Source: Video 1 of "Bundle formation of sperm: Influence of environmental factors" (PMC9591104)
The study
The authors thaw cryopreserved bull semen and film the sperm in vitro to test how physical and biochemical conditions (fluid viscosity, swim-up selection, time after thawing, capacitating additives) relate to sperm forming bundles, meaning groups of cells joined together.

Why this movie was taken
It is a representative case of bundles made of two sperm cells; the caption says it shows two such bundles. The medium contains 0.1% methyl cellulose, added to raise viscosity. Single panel, phase contrast, no fluorescent marker; each sperm has a head and a long thin flagellum (tail). The methods describe a 20x phase objective on an inverted microscope. The caption gives 100 frames per second; the methods say 200 frames per second for 2 s. The file has 400 frames, so the true duration is unsure (about 2 or 4 s). No clock is printed. Black scale bar at lower right, 20 µm. Whether BSA was present, and the time after thawing, are not stated for this movie.

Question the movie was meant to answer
How are the cells of a two-sperm bundle arranged, and how do their flagella and the bundle as a whole move?

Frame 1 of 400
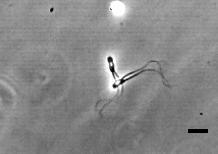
Two pairs of bull sperm lie across one another, and each pair is joined at or near the heads while its tails remain separate filaments. In each cell, dynein motors slide the microtubule doublets of the axoneme, and this sliding becomes bending waves that travel from the midpiece toward the tip and push the cell head-first. Cells fixed side by side must share one path, so their flagella can add thrust or work against each other. In other studies, nearby flagella often synchronise through the fluid and through mechanical links. Methyl cellulose raises the drag on every tail here, and the movie will test how the two tails of a pair beat together and whether the bundle advances as a unit.

At this moment one pair's heads overlap so closely that they look like a single compact body, with two tails emerging behind. These tails pass the second pair's heads and fade as they leave focus. The second pair's tails run nearly parallel, bend the same way, separate near the bend and come together again distally. This suggests similar but not identical beat phases, though one frame cannot show beating. What holds the heads together is not visible; adhesive surface proteins are one possibility. The crossing may be overlap at different depths rather than contact.

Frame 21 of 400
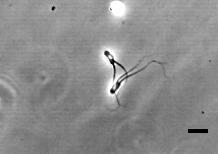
Both pairs swim as units, each pushed head-first by travelling flagellar waves while its heads stay joined. Relative to drifting debris, each pair's heads advance roughly 7-8 µm, in diverging directions. The pairs slide past each other, which favours the earlier idea that they merely overlap.

In the lower pair, the two tails bend the same way together: the curve forms near the heads, moves toward the tips and returns about every 10 frames, so the beat is roughly 10 or 20 Hz, depending on the true frame rate. The upper pair's heads swing sideways at a similar rhythm, probably as a counter-reaction to the tails' side forces.

The upper pair's tails start nearly parallel but later spread into a wedge, one fairly straight while the other arches outward. Joined heads therefore do not force equal phase: each axoneme probably keeps its own dynein-driven rhythm, with fluid and mechanical coupling only nudging it. Passing the other pair may also have disturbed them.

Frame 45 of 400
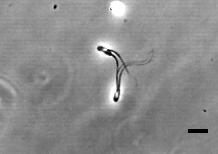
The two bundles keep swimming apart as separate units. Corrected for drift, each pair's heads advance about 9-10 µm in 24 frames, or roughly 40 or 80 µm/s depending on the frame rate. Neither bundle drags the other and neither pair's heads come apart, so the head link withstands the side forces of each beat.

The upper pair's tails spread into a wedge or loop, close until nearly parallel, then open and close again, fitting the roughly 10-frame beat. This corrects my earlier reading of independent rhythms: the two axonemes more likely share a similar frequency, with one bending slightly ahead of the other. Two tails also seem to leave the head mass at different levels, so slightly staggered heads could contribute to that lag.

The lower pair's tails bend together with a much smaller gap, while their heads rock from side to side. Tighter coupling, through the head joint or the thin fluid layer between the flagella, probably explains this, but the overlapping tails could still disturb both pairs.

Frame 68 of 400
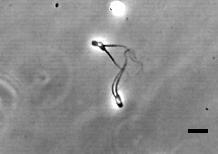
Both bundles keep swimming apart by flagellar beating: corrected for drift, each pair's heads advance about 8 µm in 23 frames, close to the earlier pace, and neither head joint opens.

The upper pair shows that this joint does not clamp the flagella. Its tails curve the same way near 46 and again near 58-60, but the leading tail bends at its base about every 9 frames and the rear tail now takes about 15. By the end they splay at roughly 50° from just behind the heads, wider than at the matching point of the earlier cycle. The two cells therefore no longer share one frequency, so coupling is probably loose. One tail emerges behind the other, beside a dark thickening that may be part of the second head or its midpiece, which supports staggered attachment.

The lower pair's tails bow and straighten together, closely spaced, swinging the heads sideways. Its bows recur every 9 frames, close to the upper pair's leading tail, as expected if these sperm have similar intrinsic beat rates. The outer tails still overlap, so contact could contribute to the splay.

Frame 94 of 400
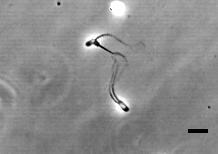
The two bundles keep swimming apart, each driven by its own flagella: corrected for drift, the heads advance about 7-8 µm in 26 frames, perhaps slightly slower than before, and both head joints hold.

The lower pair's tails still bend together. Their heads rock once every 8-9 frames, tilting when the curve sits near the neck and straightening as it moves distally. The heading also turns gradually, which suggests the beat bends more strongly or longer to one side.

In the upper pair, the leading tail arches at about this rhythm, but the rear tail straightens only around every 13 frames. They arch together at frame 77, yet at frame 94 one arches while the other stays nearly straight. This weakens my idea of a shared frequency with a fixed lag: the phase probably slips, although sampling every 4-5 frames could distort these rhythms. The rear tail's thick, straight base, probably the stiff midpiece, leaves the dark thickening behind the leading head, again supporting staggered attachment. The bundles' tails now overlap mainly distally.

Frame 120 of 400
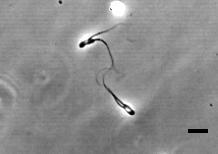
The upper bundle still swims as one unit although its two flagella no longer keep step. At frame 94 the leading tail arched while the rear tail's base was straight; at frame 120 this is reversed. The leading tail arches about every 11 frames and the rear one about every 17, so their phase really does slip. Each axoneme probably paces its own dynein activity, with the head joint transmitting force without locking the rhythm. The rear tail may also be slowed by drag from the other bundle's tails, which it still crosses distally, although no lasting attachment shows.

The lower bundle keeps its 8-9 frame beat, bends passing from neck toward tip. Its coupling loosens, however: by frame 116 one tail peels away from mid-length, and both distal arcs stay separated at frame 120.

Corrected for drift, the upper heads advance about 9 µm and the lower about 6-7 µm in 26 frames, and both joints hold. Poorly matched beats therefore do not visibly slow the upper pair, though head rocking limits this comparison.

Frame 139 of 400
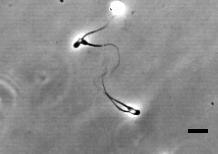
The lower bundle's two flagella switch to beating almost in opposition while still driving one joined swimmer. One tail bows away just behind the neck while its partner straightens, and the gap travels toward the tips before a new one opens about every 10 frames. From about frame 130 the two tails are more than a third of a beat apart, close to mirror images, whereas they bowed nearly together before 110. The cells keep similar rhythms, so close packing alone does not fix their phase.

In the upper pair, the tails splay widely and keep slipping: the leading tail bends near its base roughly every 8-10 frames, the rear one after about 12-13. The previous rear beat took about 17, so the rear axoneme's period varies from beat to beat. The rear cell's thick base, nearly in line with the leading head at frame 120, now meets it at an angle, so the staggered joint probably flexes like a hinge, although rolling could contribute.

Corrected for drift, the upper heads advance about 7 µm and the lower about 5 µm in 19 frames, near their earlier paces. Both joints hold.

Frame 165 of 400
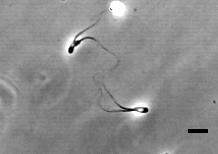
The upper bundle is driven by two flagella with different rhythms, and its joint flexes with the slower one. The leading tail arches about every 9 frames, while successive rear beats last about 18 and then 13 frames. The rear cell's thick base meets the leading head's axis at about 45-55° up to 148, folds in to about 25° by 152, opens again near 156-158 and folds in by 162-165. Each closing coincides with a basal bend of the rear tail. This strengthens the hinge idea, with the rear axoneme's bending probably working the joint.

The lower cells beat at a similar rate to each other but almost in opposition: every 9-10 frames a gap opens between their tails and moves distally. At frames 156 and 165 the tails overlap just behind the heads, then splay widely.

The visible parts of the two bundles' tails have nearly cleared each other, yet the rear tail stays slow, which weakens the idea of drag from the neighbour. Corrected for drift, the upper heads advance about 10-11 µm and the lower about 6 µm in 26 frames, and both joints hold.

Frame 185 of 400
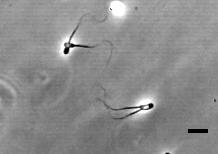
The upper bundle now swims with its two flagella pushing at a wide angle, so part of their thrust probably cancels. From about frame 168 the rear cell's thick base stands roughly 55-75° from the leading head's axis and stays there, whereas before it folded in to about 25° with each rear beat. It does not fold in near 177, although the rear tail bends at its base then, because the leading tail bends almost at the same moment and turns its own head the same way. The joint angle therefore probably depends on both cells' basal bends. Corrected for drift, the heads advance about 6 µm in 20 frames, perhaps slower than before, which fits this geometry.

The leading tail still arches about every 10 frames and the rear one about every 13, so their near-coincidence here is a crossing of two rhythms.

The lower pair changes coordination within about one beat. Its tails are still almost opposed at 161-165, but from 172 both bow to the same side, at 172 and 182, rocking the heads and keeping a nearly constant gap. A Chlamydomonas mutant's flagella also switch between in-phase and antiphase beating (PMC7616080), so such a pair may have two preferred states. Its heads advance about 5 µm. The bundles' visible tails are now clear of each other.

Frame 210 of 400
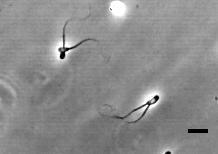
The upper bundle moves as the sum of two crossed pushes while its joint closes and reopens. The rear base folds from about 60° to about 35° of the leading head's axis at 190-192, as the rear tail bends near its base and the leading tail stays nearly straight, then opens again to 60-75°. This supports a hinge that the rear bend works when the leading head does not turn with it. A pale body in line with the thick base is probably the rear cell's head, seen flatter and lying across the leading cell's neck. The heads travel obliquely between the two pushes, about 9 µm in 25 frames corrected for drift, so the slowing I inferred from the open angle does not persist.

The rear tail bends at its base at 191 and 205, while the leading tail does so about every 9-10 frames. Their rhythms remain different.

The lower pair holds a steadier relation: its tails bow together at 190, 199 and 208. Such repetition fits similar frequencies with a stable lag. Its heads have turned about 20-25° and advanced about 7 µm. Bull sperm that do not roll swim in circles because their beat is asymmetric, and viscous media suppress rolling (PMC8387022), which may be what happens here.

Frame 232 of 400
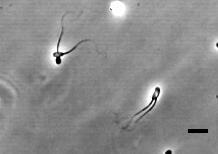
The upper bundle's two flagella have now fallen nearly into step despite pushing at a wide angle. The rear tail bends at its base at 205, 216 and 228, the leading tail at 207, 217 and 227. At 210, 221 and 232 the leading tail's base is fairly straight while the rear tail forms an S-curve. The rear beat of about 11-12 frames is still a little longer than the leading beat of 10, so the rear tail passes from slightly ahead to slightly behind. A chance alignment of two drifting rhythms is therefore as likely as coupling.

The crossed heads rock together, but their angle is not fixed: the rear base swings between about 55° and 80° from the leading head's axis, widest at each basal bend of the leading tail. The joint stays wide and keeps flexing, and this shared rocking may help entrain the axonemes.

The lower pair also tightens: its tails bow together at 217 and 226, and the wide gap seen at 210 shrinks until the tails run almost parallel at 232.

Corrected for drift, the upper heads advance about 9 µm and the lower about 5-6 µm in 22 frames. Better step brings no clear speed gain.

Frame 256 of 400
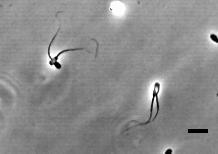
The upper bundle's flagella fall out of step again, so the near-synchrony at 210-232 was only a passing alignment. The rear cell's bend forms near its base at 240-242, reaches mid-tail by 248 and moves distally as a new bend forms at 256, giving roughly 14 frames per beat. The leading tail bows near its base about every 10.

The crossed heads tilt strongly at 244 and 256, and the joint swings with them. The rear base closes to about 60-65° from the leading head's axis at 240-242, as the rear tail bends, and opens to about 95° at 256, as the leading tail bends. The adhesion thus lets the heads pivot under each cell's torque without giving way, yet this shared load has not held the two rhythms together.

In the lower pair, the tails bow close together at 244 and 252 and gape at 240, 248 and 256, fitting similar beats with a lag that has grown to roughly a tenth to a fifth of a beat. The tight packing seen at 232 was one phase of this cycle.

The upper heads advance about 7-8 µm in 24 frames, near their earlier pace. The lower heads manage only about 4 µm, clearly slower than before.

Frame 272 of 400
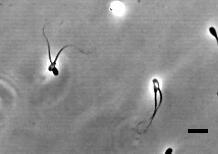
The upper bundle's joint keeps swinging with the beats instead of holding one angle. The rear cell's base stands about 65° from the leading head's axis at 261, nearly crosswise by 266-268, and about 65-70° again at 272. It opens as the leading tail bends at its base and closes as that bend passes and the rear tail bends in turn. The adhesion probably permits pivoting, although rolling of either cell could also change the apparent angle.

The rhythms stay distinct. The leading tail repeats its bend about every 10 frames and the rear tail about every 13. The upper heads advance about 7-8 µm in 16 frames, part of which is the leading head's own rocking.

The lower tails bow together at 259-261, but by 269 they cross behind the heads and gape distally, and a new proximal gap follows at 272. Their lag has grown to about a quarter of a beat, making my "stable lag" too strong. This pair advances only about 4 µm, its head joint intact.

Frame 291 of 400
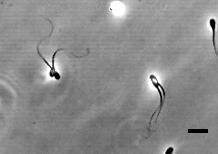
The upper bundle's joint swings further as the two flagella take turns bending. The rear cell's base lies nearly crosswise to the leading head at 278, opens beyond a right angle at 286-287 as the leading tail bends sharply behind its head, then narrows to about 65° by 291. The narrowing comes as the rear tail's base bends and the leading head turns back. After its bend at 269 the rear tail re-forms one at the base only at 286-289, a slow beat of about 20 frames. The hinge therefore seems to answer both cells, although a bending midpiece could mimic part of it. The leading tail keeps its 10-frame rhythm, bowing at 278 and 288.

The lower pair's lag repeats for two beats at about a quarter cycle: the tails bow together at 281 and 291, part at 275 and 285, and cross behind the heads at 278 and 288. The heads tilt further at 291, so the turn continues.

The upper heads advance about 6 µm and the lower about 4 µm, while an apparently single sperm nearby covers about 7 µm. Joining brings no evident speed advantage here, though one cell is weak evidence.

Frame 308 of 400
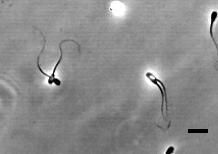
The upper bundle's flagella fall into a nearly common rhythm again, and its head joint flexes with that beat. The rear tail has quickened from roughly 20 frames to about 11-12, close to the leading tail's 8-11, and the two now bend about half a beat apart. As the leading tail bends sharply near its neck at 294 and 305, the two heads splay into distinct lobes; they tuck closer at 299-302. This supports the hinge idea, with the leading cell's basal bend also turning its head. After earlier slips, this match may again be temporary.

The lower pair's tails travel closely together, bowing proximally at 299-301 and 308 and nearly straightening at 297 and 305. The bow keeps the same side, consistent with the asymmetric beat proposed for its turn, and the tail gap stays narrow.

The upper heads advance about 7 µm and the lower about 4 µm in 17 frames; the single sperm covers about 7 µm.

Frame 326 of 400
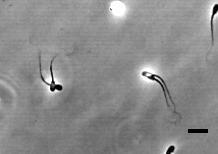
The upper bundle's flagella keep beating at almost the same rate, about half a beat apart: the leading tail bends at its base at 307 and 317 and again at 326-327, the rear tail at 312 and 323. Beats of about 10 and 11 frames have now kept nearly the same offset since 296. This is longer than the earlier alignment, so mechanical coupling through the joint looks more plausible, though chance remains possible. The heads rock mainly with the leading beat. The leading head tilts furthest at 326, lying nearly crosswise as its tail bends near the base, without the joint separating. Parts of both tails fade at similar phases, probably from out-of-plane bending or fast sideways motion.

The lower pair keeps its own faster rhythm, bowing together at 309, 318 and 327. Between bows, a gap opens behind the heads at 311 and 320 and moves distally, so the modest lag returns after the narrow spacing of the last note. From bow to bow the heads turn about 15° in all, supporting the asymmetric beat.

The upper heads advance about 7 µm and the lower about 4-5 µm in 18 frames; the single sperm covers about 7 µm.

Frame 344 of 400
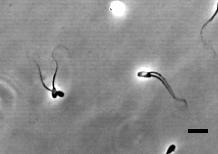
The upper bundle's flagella lose their half-beat offset and for two beats bend together instead. The leading tail bends near its base at 326, 335 and 344 and straightens at 332 and 341, a 9-frame beat. The rear tail's next bend is delayed to 336, a beat of about 13 frames, and the following one comes at 346. The relative phase has therefore moved by about half a beat, so the match since 296 was not a stable lock and my argument for coupling through the joint weakens. The heads rock mainly with the leading beat, splaying at each of its basal bends, probably because that bend applies the larger torque.

The lower pair becomes better synchronised. A gap opens behind the heads at 329 and moves distally by 332, but in the next beat it is narrower and the tails nearly merge by 341. Successive bows turn the heads another 15-20°.

The upper heads advance about 7-8 µm and the lower about 5 µm in 18 frames, so the lower pair's tighter step still brings no evident speed gain. Both joints hold.

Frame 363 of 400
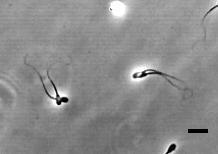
The upper bundle's flagella keep slipping against each other, so the joint transmits force without setting a common rhythm. The leading tail bends near its base at 344, 353 and 363 and straightens around 350 and 360, while the rear tail's 347 and 350 shapes return at 360 and 363. Beats of roughly 9-10 and 13 frames let the leading cell gain about another half beat, bringing the visible proximal tails nearly parallel by 363. The head lobes splay at each leading basal bend and tuck closer between, supporting torque from that bend as the cause of the rocking.

The lower pair's tight step was also temporary: a narrow gap at 347 becomes a wide one at 357, moves distally by 360, and leaves the tail ends splayed at 363. The bows still recur every 9-10 frames and turn the heads another 15-20°, so the steering asymmetry probably survives looser synchrony.

The upper heads advance about 8 µm and the lower about 5-6 µm in 19 frames, and both joints hold.

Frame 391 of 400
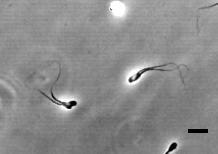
The staggered-head bundle, the upper pair in earlier notes, still swims as one unit with two unequal engines. Its leading tail bends and straightens every 9-10 frames, while the rear tail bends at its base near 375 and again near 390-391, having last done so near 359. That beat of about 16 frames is slower than the recent 13, so the rear axoneme's rhythm varies again. At 391 the rear base folds against the leading one while the heads splay, so the joint pivots without parting.

The other bundle keeps a steadier lag, about a quarter of a beat, for three beats: its tails draw together at 363, 372, 382 and 391, and part at 368, 377 and 386. Its heads turn roughly another 20-25°, consistent with a persistently asymmetric beat.

The staggered pair advances about 9 µm in 28 frames and its neighbour about 6-9 µm, the latter faster than in the middle of the movie. Both now travel further per beat than when the neighbour's tails were tightly in step, so tight synchrony is not needed for speed here.

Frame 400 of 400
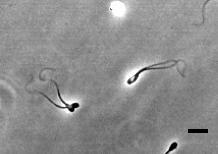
Each bundle ends the movie still joined and still driven by its own pair of flagella. In the staggered pair, the leading tail bends near its base at 393-395, straightens by 397 and begins to bend again by 400, keeping its usual 9-10 frame beat. The rear tail's strong curve of 391 moves distally and its base straightens, but the 391 shape has not returned, so the rhythms remain different. The head lobes draw closer around 393-397 and splay again at 399-400, supporting torque from the leading basal bend working a flexible joint.

In the other pair, a gap opens behind the heads at 393-394 and moves distally by 400 while the proximal tails close up again, fitting similar beats with a lag of about a quarter cycle.

The heads advance about 3 and 2 µm respectively. Across the movie, adhesion near the heads therefore makes two sperm one swimmer without imposing a lasting common beat. What molecules hold them, and whether joining aids speed, remain unresolved here.

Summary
Two bull sperm joined near the head make one swimmer with two engines. Dynein-driven bends travel down each flagellum, and the joint adds both cells' thrust, side forces and torque. The pairs start crossed (frame 1), swim apart, and have visibly separate tails by about frame 185. In the staggered pair, the leading tail beats every 9-10 frames throughout, while the rear tail varies between about 10 and 20 (mean about 14). Their phases slip from about 45 on, apart from near matches around 205-230 and 296-345. The angle between the leading head and the rear tail's base swings with the beats all along and widens overall, from about 35° before 165 to about 65° near 210 and 80° after 250. In the closely aligned pair, both tails beat every 9 frames (about 11 or 22 Hz, depending on frame rate), but their relation changes: nearly together at 40-110, almost opposed at 130-165, together again at 175-235, then lagging by up to a quarter of a beat. By 400 this pair has turned through about a full circle. The staggered pair follows nearly half of a much wider circle, while its leading head turns further as the joint opens. The staggered pair advances faster, about 140-150 µm against 100-120 µm in all. Neither joint parts.

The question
The movie answers this partly. Both pairs join near the heads, with free tails, and move as units. One is compact, with tails leaving nearly together (frames 1, 232, 308). The other is staggered and pivots: nearly in line at 120, crosswise at 232, splayed into two lobes at 308 and 400. Its tails beat at different rates for most of the movie, so joining does not impose lasting synchrony. Both bundles rock with the beat and follow curved paths. Exact head contacts, out-of-plane motion and true speeds remain unclear. One apparently single sperm nearby swims about as fast as the staggered pair, so the movie cannot show whether joining aids swimming.

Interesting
1. Both bundles circle in the same sense (compare frames 1, 120, 232, 308 and 400), but the single sperm at the edge curves the other way (272-326), and so does the three-cell bundle in the paper's next movie. Asymmetric beating without rolling makes single bull sperm circle in viscous media (PMC8387022), so the turning need not come from joining. What sets its sense here is a guess: which face of the cell meets the glass, or which surface it swims along. Test: track many singles and pairs at both surfaces, in 3D.

2. The compact pair switches between shared and opposed beating within about a beat (frames 165-172) at nearly constant frequency. A Chlamydomonas mutant's flagella also switch between such states (PMC7616080). I am confident of the switch, not of its cause. The staggered pair's rear tail instead keeps an uneven, slower rhythm, perhaps from load at the joint or weaker dynein or ATP supply after thawing. Test: vary viscosity, or separate the cells and compare their own rhythms.

3. The compact pair never clearly shows two heads (frames 232, 400). Its heads may be stacked, or this could be one abnormal two-tailed sperm, contrary to the caption. My confidence in that alternative is low. Test: nuclear and acrosome staining with confocal imaging or electron microscopy.

